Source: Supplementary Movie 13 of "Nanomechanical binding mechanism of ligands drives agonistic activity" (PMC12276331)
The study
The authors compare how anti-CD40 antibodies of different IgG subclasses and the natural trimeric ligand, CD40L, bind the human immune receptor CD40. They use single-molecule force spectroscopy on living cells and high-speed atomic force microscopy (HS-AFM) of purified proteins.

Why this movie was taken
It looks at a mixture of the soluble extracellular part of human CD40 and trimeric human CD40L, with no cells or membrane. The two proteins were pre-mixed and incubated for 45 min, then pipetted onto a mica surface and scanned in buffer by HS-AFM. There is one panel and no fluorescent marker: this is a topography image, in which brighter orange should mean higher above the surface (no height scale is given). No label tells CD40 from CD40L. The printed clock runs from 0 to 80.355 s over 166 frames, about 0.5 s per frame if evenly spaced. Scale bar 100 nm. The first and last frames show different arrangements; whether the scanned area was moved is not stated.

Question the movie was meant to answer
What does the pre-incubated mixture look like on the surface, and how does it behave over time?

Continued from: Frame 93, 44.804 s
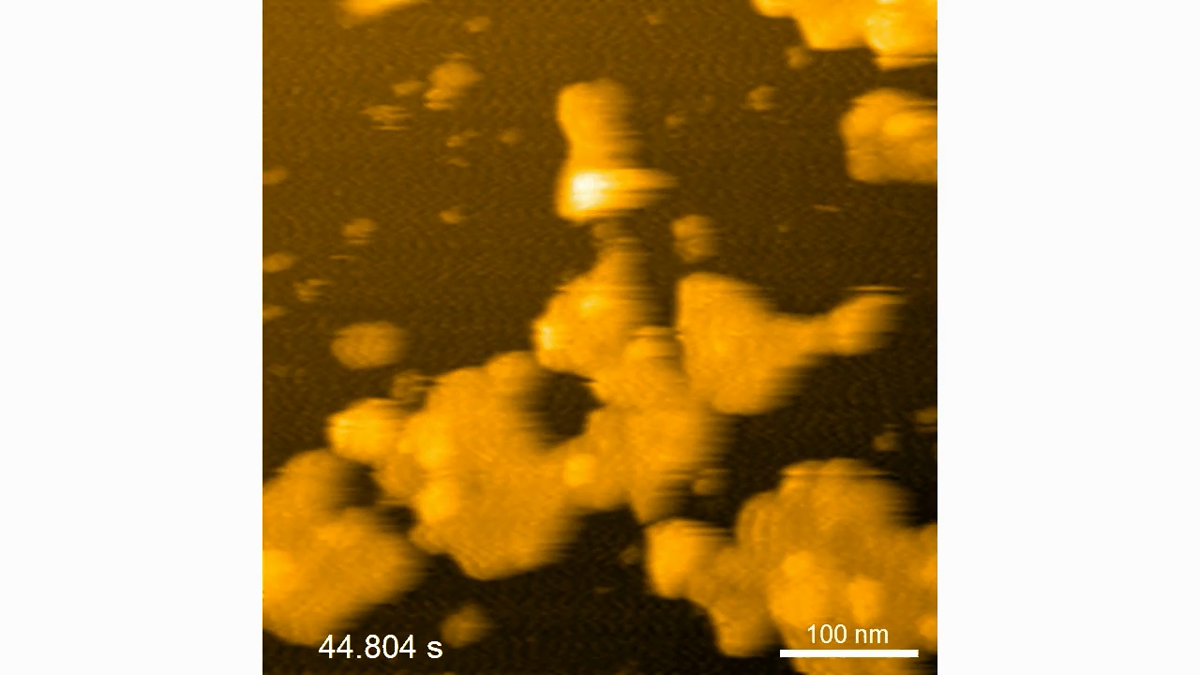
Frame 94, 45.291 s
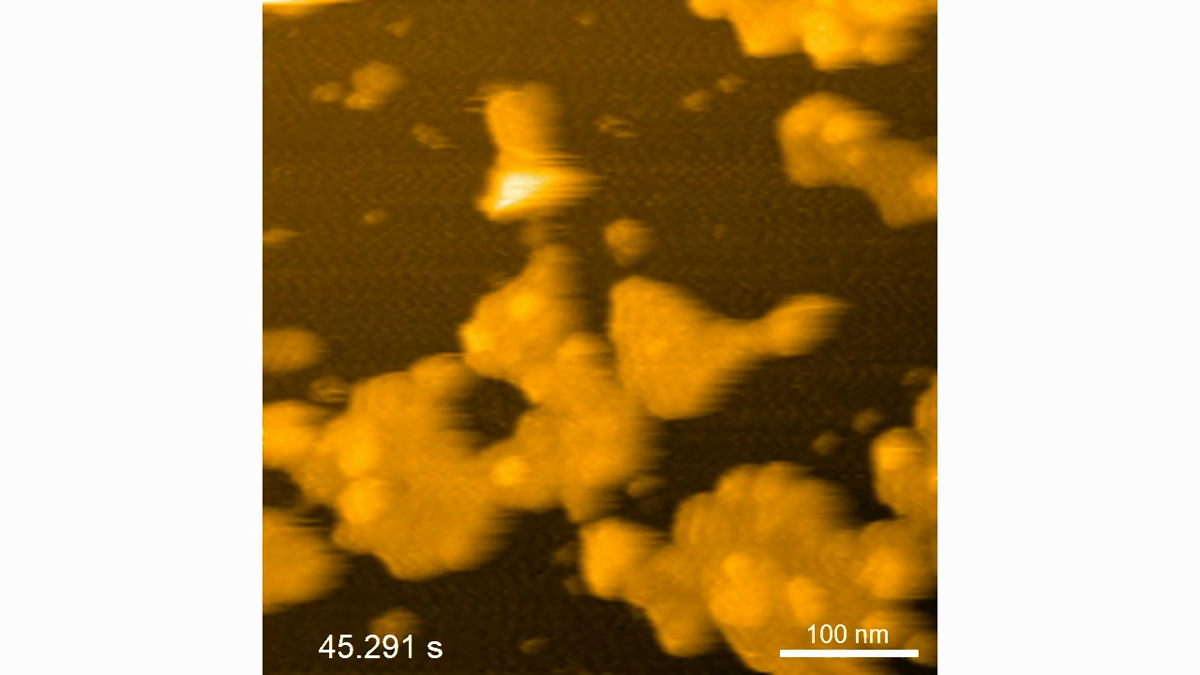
The newly arrived cap survives a second scan, so the protein on the two-lobed body's lower lobe was not just a single-scan spike. It sits on the same lobe after everything shifts about 50 nm together, but its outline changes from a band to a wedge and it is still streaked. Probably the cap is a loosely held aggregate rocking or settling under the tip; two scans, half a second apart, cannot show stable binding. The neighbour that lost its tall material stays flat-topped with only a modest high spot, which supports real removal.

The base layer does not remodel: the pore and the arm with its end lobe keep their shape, and the armed patch still shows no clear fusion with the network despite lying almost against it. Newly viewed mica shows the granular body continuing into further lobes, so it too is part of a larger assembly, already formed rather than growing.

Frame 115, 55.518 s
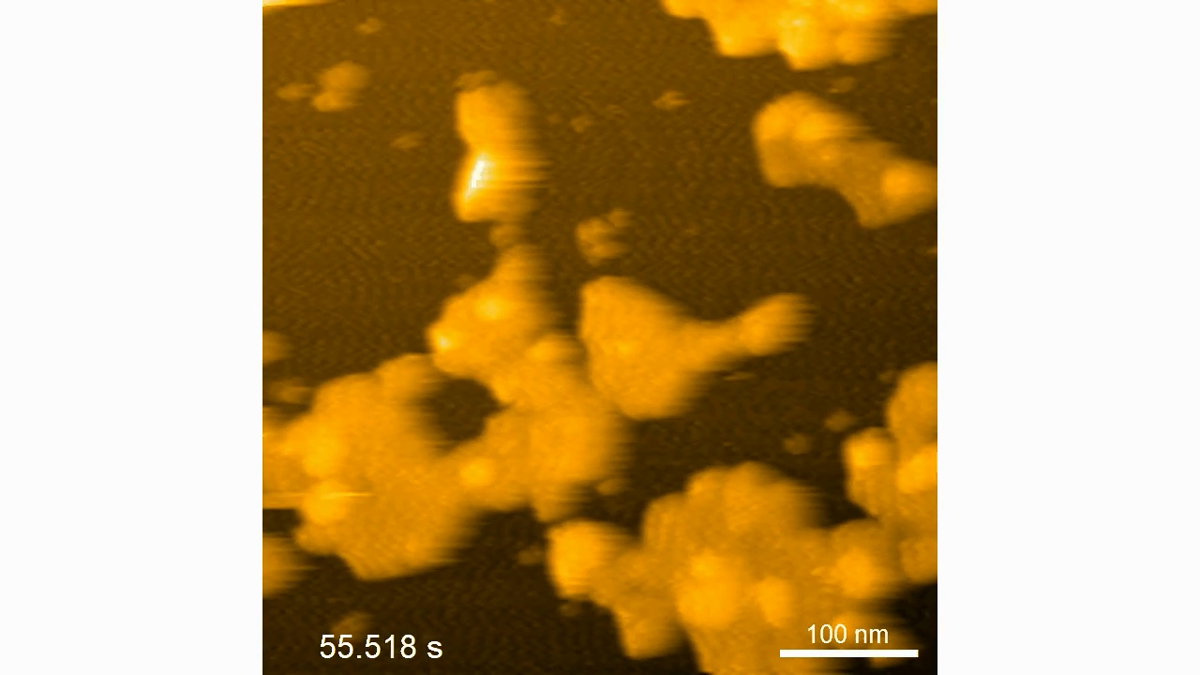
The cap turns out to be retained rather than passing over: it stays on the two-lobed body's lower lobe in every scan I can check across 10 s. Its broad, streaked wedge narrows to a steep ridge by about 50–55 s, so the loose protein probably settled into firmer contact or shed its weakest part to the tip, although better tip tracking could also sharpen it. This strengthens the case for adhesion between aggregates, without showing that it is specific CD40–CD40L binding.

The base layer stays fixed while the view drifts only about 20 nm. The ring keeps its pore, and the armed patch still does not visibly fuse with it despite more than 10 s of near-contact, again suggesting that adsorbed assemblies cannot reorganise freely.

Small protein, by contrast, moves along the edges of these bodies. From 53.1 s, faint, streaky material sits at the upper end of the two-lobed body but in a different position from scan to scan, so it is a loosely held visitor rather than a new lobe. Near the armed patch, a speck about 20 nm across lies just above a fixed particle at 55.0 s and touches it at 55.5 s. The particle has gained a contact rather than split, though one scan cannot show binding.

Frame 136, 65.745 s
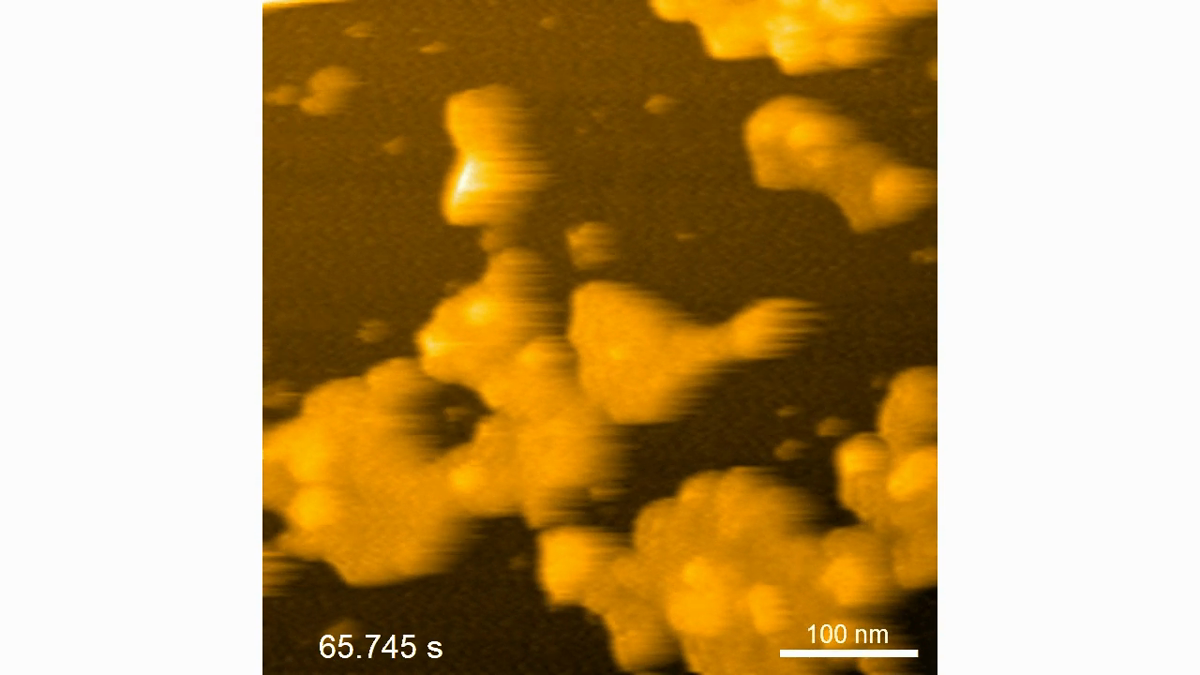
The large assemblies have stopped changing at this resolution, while small protein diffuses around them. The ring, the armed patch and the granular body keep their outlines for another 10 s, and the high cap stays on the two-lobed body's lower lobe, now retained for about 20 s. The longer trailing edges appear on many bodies at once, so they probably reflect poorer tip tracking rather than spreading protein.

The contacts made by small protein are brief. The speck that touched the fixed particle near the armed patch is off it by 56.0 s. A speck of the same size wanders within a few tens of nanometres of it, touches it again at 60.4 s and is gone by the next scan. The material at the two-lobed body's upper end has also left. Beneath the arm, another speck appears in stepwise new positions in most scans from 62.3 to 65.7 s, ending beside two fixed neighbours. A fourth, about 20 nm across, changes place near the network's margin from 64.3 s. This is what surface diffusion with weak, reversible encounters would give, though the tip may help move them.

In the latest scan, a speck roughly 15–20 nm across sits inside the previously empty pore. It could be a single complex or small oligomer, but one scan cannot establish binding.

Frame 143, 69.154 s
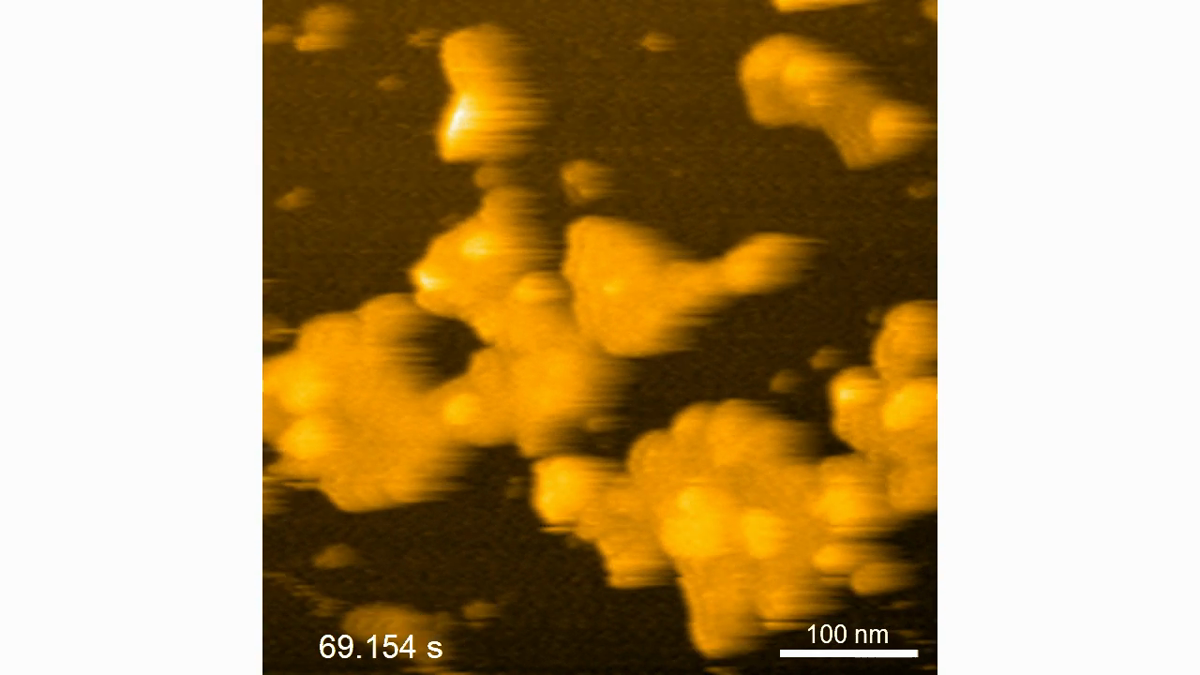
The speck in the ring's pore did not bind: the pore is bare again by the next scan, 0.5 s later, and stays so through 69.2 s. It was either a complex touching down briefly or noise, so it is not evidence of the network growing inward.

Small proteins remain the mobile fraction. Beside the upper-left edge of the network, a speck about 20 nm across can be followed in every scan: it sometimes barely moves and sometimes steps 25–50 nm within 0.5 s, ending about 70 nm from its first position without joining the network. Such a path fits one complex or small oligomer diffusing on mica, although pushing by the tip or replacement by a similar particle cannot be excluded. One of three specks below the arm has also gone, while its two neighbours keep their spacing, so mobile and pinned particles of similar size lie side by side.

The ring, the armed patch and the high cap, now held for about 24 s, do not remodel. As the view shifts about 50 nm, the granular body's lower end appears as a blunt, packed lobe, so this assembly is compact and bounded there, whereas others are open chains.

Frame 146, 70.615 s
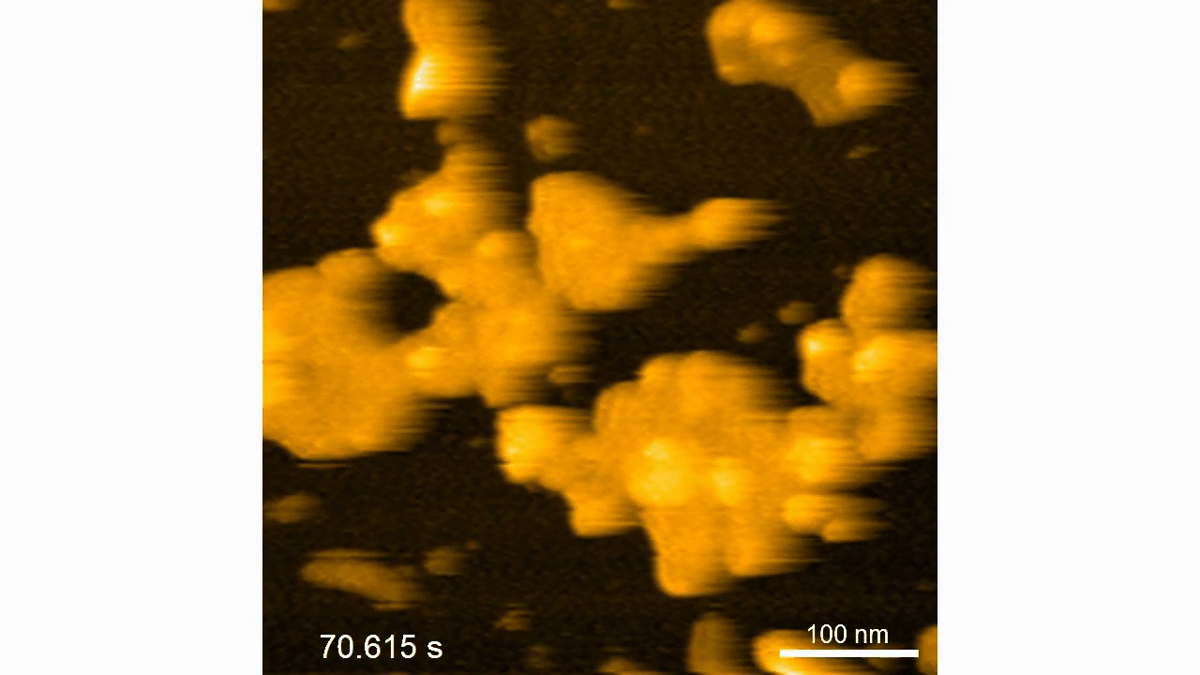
The assemblies do not remodel over these 1.5 s. The ring keeps its pore, the armed patch stays nearly against it without clear fusion, and the high cap is still in place after about 26 s. Two specks below the arm hold their spacing while everything shifts about 40 nm with the scan.

The drift brings fully into view a body roughly 85 nm long and 30 nm wide, clearly lower than the network and without distinct beads. It is probably a thinner layer with little protein stacked on it, whether assembled that way or flattened by mica, so not every elongated assembly is a string of tall units. It keeps its general outline for three scans. Line-like streaks just above it at 69.2 s are gone 0.5 s later, fitting loosely held protein or tip interference.

A small particle below the separate lobed body at the upper right may have slid about 15 nm, but it was cut off by the view's edge earlier, so this is tentative.

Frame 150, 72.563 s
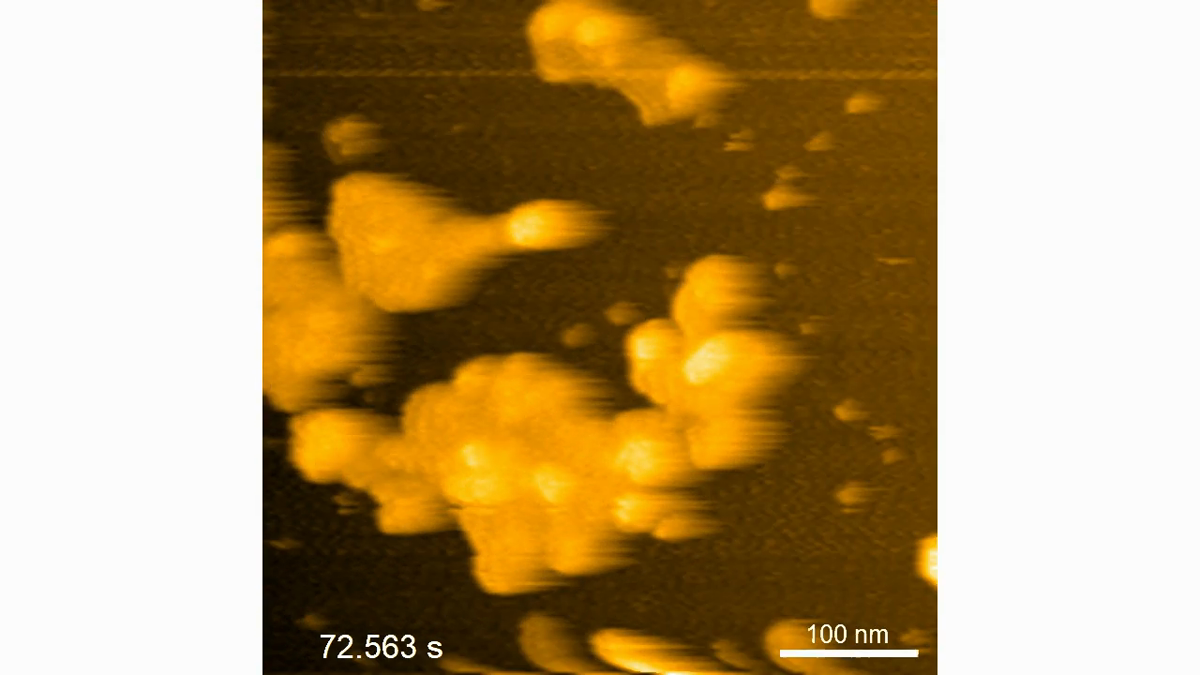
The large assemblies keep their architecture, but protein on top of them or at their edges may still be moving. The arm's end lobe turns distinctly taller at 71.1 s and stays so through 72.6 s. The display also brightens, yet the lobe goes from clearly lower than the granular body's own high spots to at least level with them, so protein probably landed on it or rearranged there, though tip tracking could contribute. Below the granular body's left arm, a speck roughly 15–20 nm across emerges from the body's margin at 71.6 s and stands just off it in the last two scans. A similar speck sat against the same margin at 68.7 and 69.6 s, so this is probably protein shifting along the edge rather than a fresh arrival.

As the scan moves sideways by about 135 nm, the granular body appears joined to a cluster of rounded lobes, making one assembly about 350 nm long. Beyond it lie only small scattered particles, so protein is unevenly divided between large aggregates and small species. The cap on the two-lobed body persists to 72.1 s, then leaves view.

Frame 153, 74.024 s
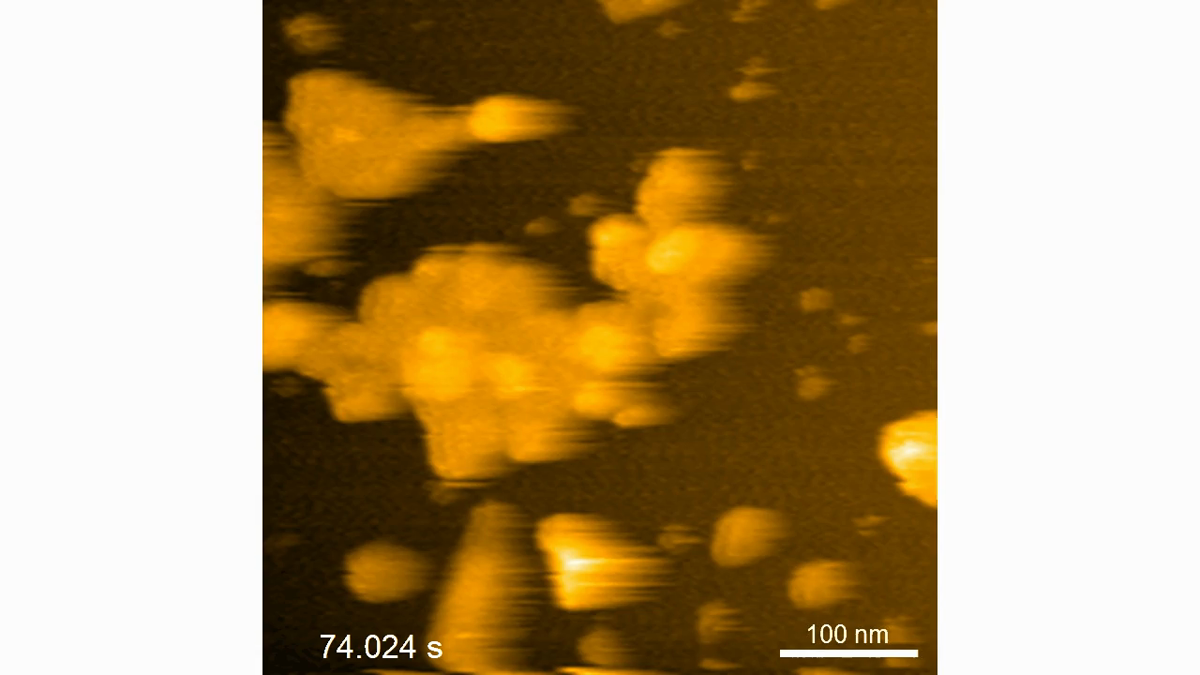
The large assembly still does not remodel: the granular body and its attached cluster keep their lobes and high spots for 1.5 s while the view shifts about 80 nm. The arm's end lobe also remains high. The two specks below the arm and the four small particles beside the cluster keep their spacing, so much of the small material here is immobile too.

Newly viewed mica holds mainly separate bodies: rounded ones about 45–55 nm across, a tapered one and a tall, streaked one. The rounded bodies match chain lobes in size, adding to the case for unjoined units of a similar kind. The tapered body stays roughly 15–20 nm below the granular body without joining it.

The speck below the granular body's left arm stays beside it in all three new scans, within roughly 15 nm of its margin and changing outline slightly, so it is loosely retained there without visibly merging. Another, about 20 nm across, appears at the granular body's lower end only in the latest scan; it could be arriving protein, shed material or tip interference.

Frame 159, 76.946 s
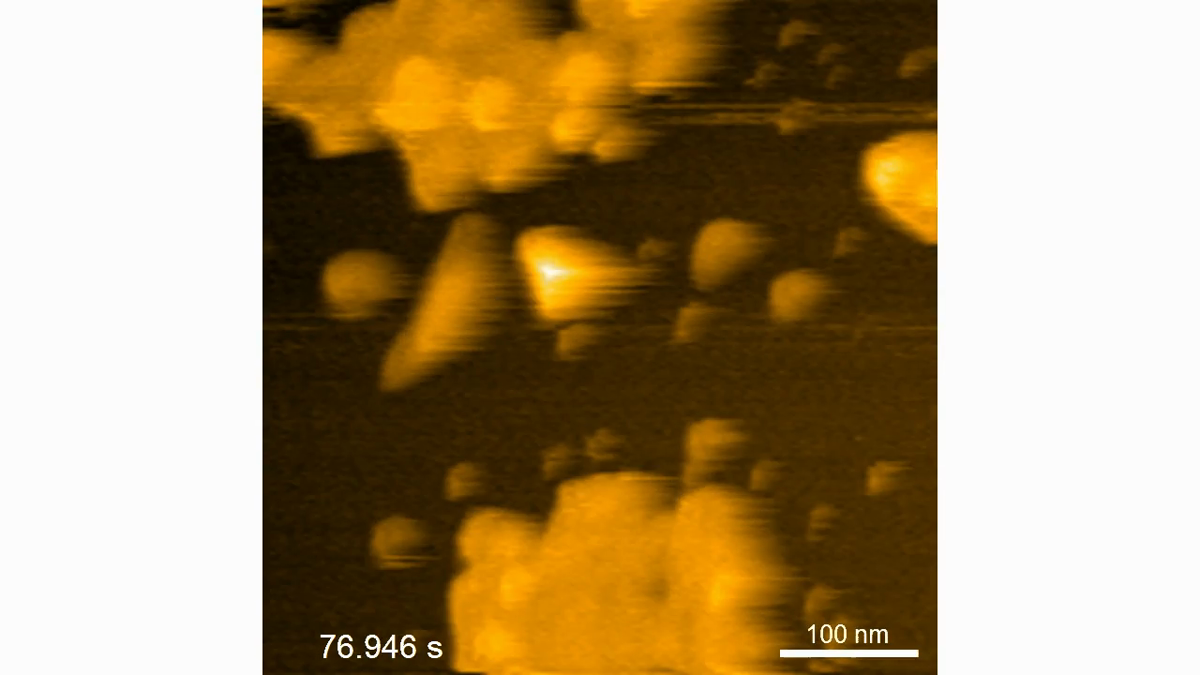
The assemblies again hold rather than remodel, and the speck at the granular body's lower end is gone by the next scan, 0.5 s later, so it was a brief contact or tip interference, not docking. As the scan moves about 190 nm in two jumps, the tapered body proves to be a smooth, low structure roughly 140 nm long. It stays separated from the granular body by a narrow dark gap for 3 s, again suggesting that adsorbed neighbours cannot reorganise to join. The tall body beside it keeps its peaked outline scan after scan, so its aggregate is probably firmly held, with its streaks mostly due to tip tracking.

Newly viewed mica reveals another large, lobed assembly, about 240 nm across and broad-topped, probably many units packed side by side. Its upper margin keeps its form as it comes into view, so it predates this view. Particles about 20–40 nm across lie around it, apparently unincorporated; they could be unjoined complexes or oligomers.

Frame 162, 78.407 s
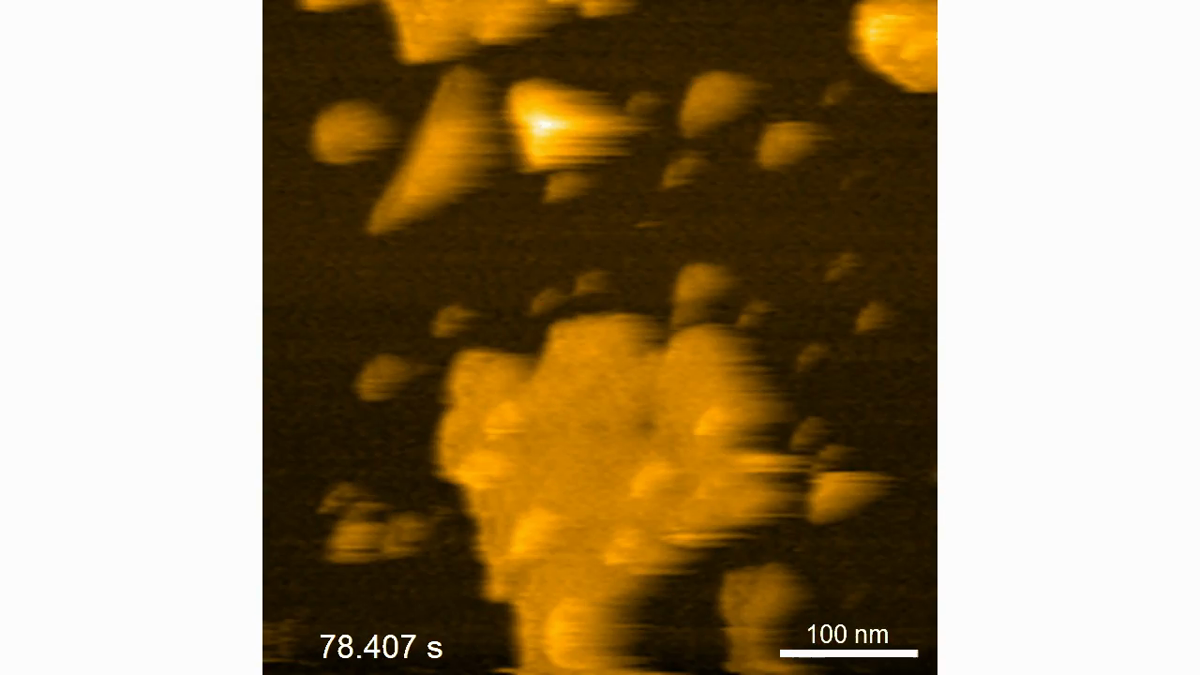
The newly exposed assembly is a broad, preformed sheet carrying taller units, and it does not remodel during these 1.5 s. As the scan moves about 110 nm, the sheet is seen to narrow toward its lower end; its full length cannot be judged yet, because the scan was still moving and stretches that end. A small dip in the sheet and high spots roughly 25–40 nm across keep their places from scan to scan. The dip is probably a packing gap, and the spots may be protein stacked on a base layer, although mica could have flattened a looser aggregate.

Small particles along the sheet's upper margin keep their spacing without joining it, again suggesting that adsorption limits incorporation. Short streaks on bare mica at 77.4 s are gone 0.5 s later, fitting weakly held protein or tip interference. Sharper streaks at the sheet's right edge nearly reach a neighbouring body in the latest scan; loose protein there is possible, but no new contact is resolved.

